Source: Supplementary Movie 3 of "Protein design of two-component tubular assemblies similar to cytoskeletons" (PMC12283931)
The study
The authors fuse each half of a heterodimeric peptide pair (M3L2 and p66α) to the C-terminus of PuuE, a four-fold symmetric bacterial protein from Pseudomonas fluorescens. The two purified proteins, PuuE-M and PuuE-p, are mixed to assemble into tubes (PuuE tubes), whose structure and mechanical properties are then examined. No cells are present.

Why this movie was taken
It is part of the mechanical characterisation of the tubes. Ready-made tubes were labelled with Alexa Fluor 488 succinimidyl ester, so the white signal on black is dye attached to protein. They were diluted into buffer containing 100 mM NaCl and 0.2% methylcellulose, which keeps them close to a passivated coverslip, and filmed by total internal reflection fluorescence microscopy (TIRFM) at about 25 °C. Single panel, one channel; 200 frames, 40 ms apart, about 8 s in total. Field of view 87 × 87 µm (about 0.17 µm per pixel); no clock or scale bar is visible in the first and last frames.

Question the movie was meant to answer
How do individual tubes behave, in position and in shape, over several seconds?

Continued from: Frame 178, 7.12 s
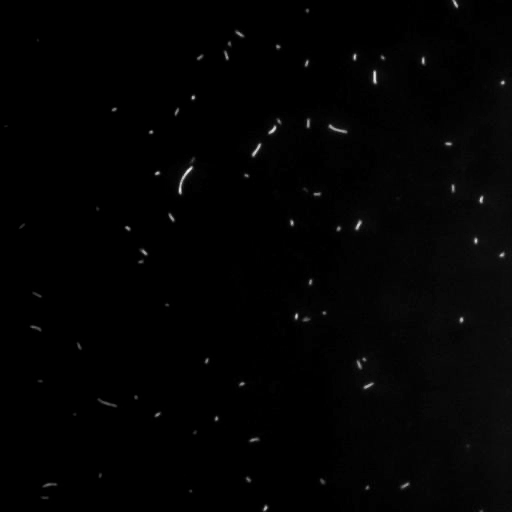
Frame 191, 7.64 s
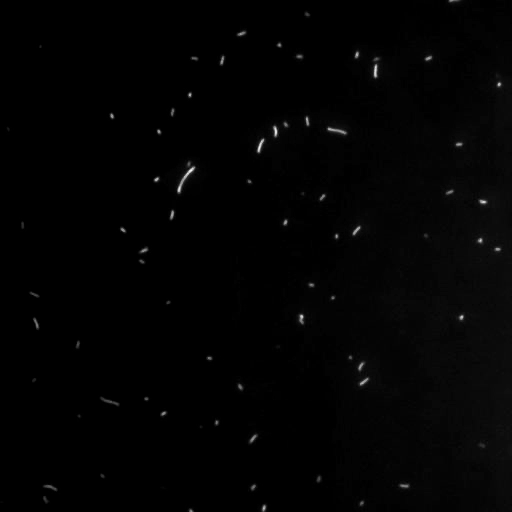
Thermal kicks now appear to flip a bend. The upper-central 3.5 µm tube loses its strong arc by 7.20 s, lies nearly straight at 7.28 s, and from about 7.40 s bows faintly toward the opposite side. This resembles its slight reversal near 3.58 s and weakens the case for built-in curvature in that tube, although rolling could mimic it. The longest tube opens, bows again by 7.40 s and ends as a shallow arc, on the side it has held since about 2.5 s. The curved 2 µm rod steepens by about 50° yet carries its bend with it, so a fixed kink or angled joint remains the better reading there.

Rotation is again uneven. The short rod below the longest tube turns roughly 160° in one sense after 7.20 s, while the 2.5 µm tube and bright central rod each tilt toward horizontal and swing back.

The dim short tube overlaps the longest tube's upper end from about 7.2 to 7.5 s and still lies beside it at 7.64 s, without moving with it as a fixed extension. The lower-right rod and spot part. Two short tubes meet in the lower centre, too recently to judge.

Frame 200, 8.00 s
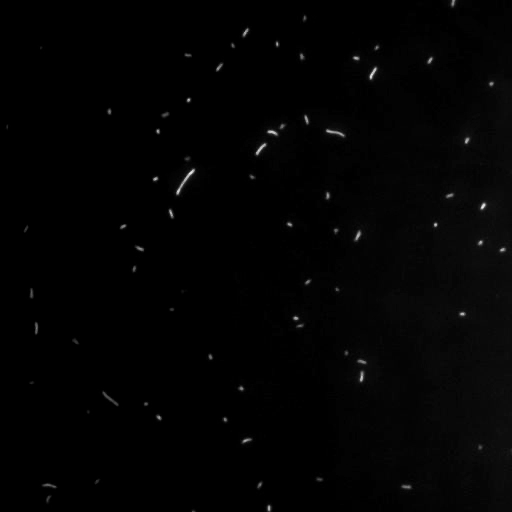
Thermal collisions keep the tubes turning and flexing to the end, without shared drift. The curved 2 µm rod gives the clearest result: it swings about 75° to near horizontal, much of it within the first 80 ms, and its bend rotates with it. That fits a fixed kink or angled joint better than a passing flexure.

The longest tube opens from an arc to a shallow bow, still on the side it has held since about 2.5 s, so mild built-in curvature stays possible. The upper-central 3.5 µm tube's faint bow at 7.64 s deepens in the same direction by 8.00 s, making its apparent reversal more convincing, though rolling could mimic it. The lower-left 3.5 µm tube straightens while turning about 23°. The bright central rod first tilts toward horizontal, then jumps to near vertical between 7.80 and 7.88 s.

The dim short tube leaves the longest tube's upper end after about 7.72 s and drifts more than 2 µm off, so even this repeated contact made no joint. The lower-centre pair parts by 7.88 s and ends about 1.5 µm apart. A bright spot appears near the right at 7.76 s, probably a short tube entering the evanescent field.

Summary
PuuE-M and PuuE-p link through their M3L2/p66α peptides into tubes, which methylcellulose keeps close to the glass. With no motors present, thermal collisions drive their diffusion, rotation and bending; any shared drift was small (mean shift under 1 µm in 8 s, against a spread of about 2.5 µm). Mobility fell steeply with length: diffusion coefficients were roughly 0.7 µm²/s below 1 µm and 0.1 µm²/s at 3–5 µm, and typical turns in 0.2 s were about 60° for 1.2 µm tubes, 20° at 2.6 µm, 9° near 3.5 µm and 6° for the longest, as rotational drag predicts.

The 5 µm tube repeatedly bowed and straightened, sometimes within about 80 ms (2.45, 5.55, 7.12 s). Its bend reversed once, through a straight, faintly S-shaped form at about 2.49 s: it bulged one way for the first 2.4 s and almost always the other way afterwards, without turning end for end. The upper-central 3.5 µm tube bowed more weakly and changed sides several times, for instance near 3.2, 3.5 and 3.7 s. Most contacts between tubes opened, and none showed a lasting joint.

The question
The movie answers this clearly in quality, but only partly in quantity. Individual tubes wander and rotate without a preferred direction, and longer ones bend and recover as stiff but flexible filaments. The middle of the 5 µm tube was offset from its ends by about 0.6 µm one way early on and 0.4 µm the other way later, with fluctuations of about 0.2 µm around each; in tubes near 3.5 µm the offset varied by only about 0.1 µm. That small variation would suit a persistence length of several tens of micrometres. The 5 µm tube gives a similar value if its arcs are rest shapes, but only about 10 µm, close to actin's 8–11 µm (PMC11786770), if it is straight at rest. A few tubes over 8 s cannot decide between these; contour tracing of many long tubes is needed.

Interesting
1. A rod of about 2 µm in the upper centre is bent from about 0.7 s. Its bulge changed sides once, near 2.1 s, and then stayed on the same side of the rod to 8.00 s while it turned through about 240°. This is the best case for a fixed bend, perhaps a lattice defect or an angled joint, with the one flip being a roll about its axis. I am fairly sure of the bend, less of its cause. Electron microscopy could look for kinks.

2. Tubes meet repeatedly but part, as at 2.53–2.77 and 5.59–5.99 s. Some contacts linger: the far-left pair stayed at or near contact from about 1.9 to 4.2 s, and a dim tube returned to the 5 µm tube's end between 6.0 and 7.7 s, before leaving. Perhaps matching peptides are rarely exposed or aligned, or dye blocks ends. Methylcellulose at 0.2% is where concentrated actin begins to bundle (PMC2443286), so crowding may prolong contacts without any joint. Some may be overlaps at different heights. Mixing two-colour tubes at higher density, with sparse or site-specific labelling, would test joining.

3. The 5 µm tube kept to one side for 2.4 s and then to the other for over 5 s. Judging from its own drag, even an actin-like bend should relax in about 0.3 s, so chance around a straight rest shape looks unlikely. A curved tube that turned over once, or a switch between bent lattice states, fits better. Its middle and ends did not dim as it passed through straight, so a roll must have happened while pressed flat. I am moderately sure. Sparse marks along tubes, followed in three dimensions, could separate rolling from shape change.

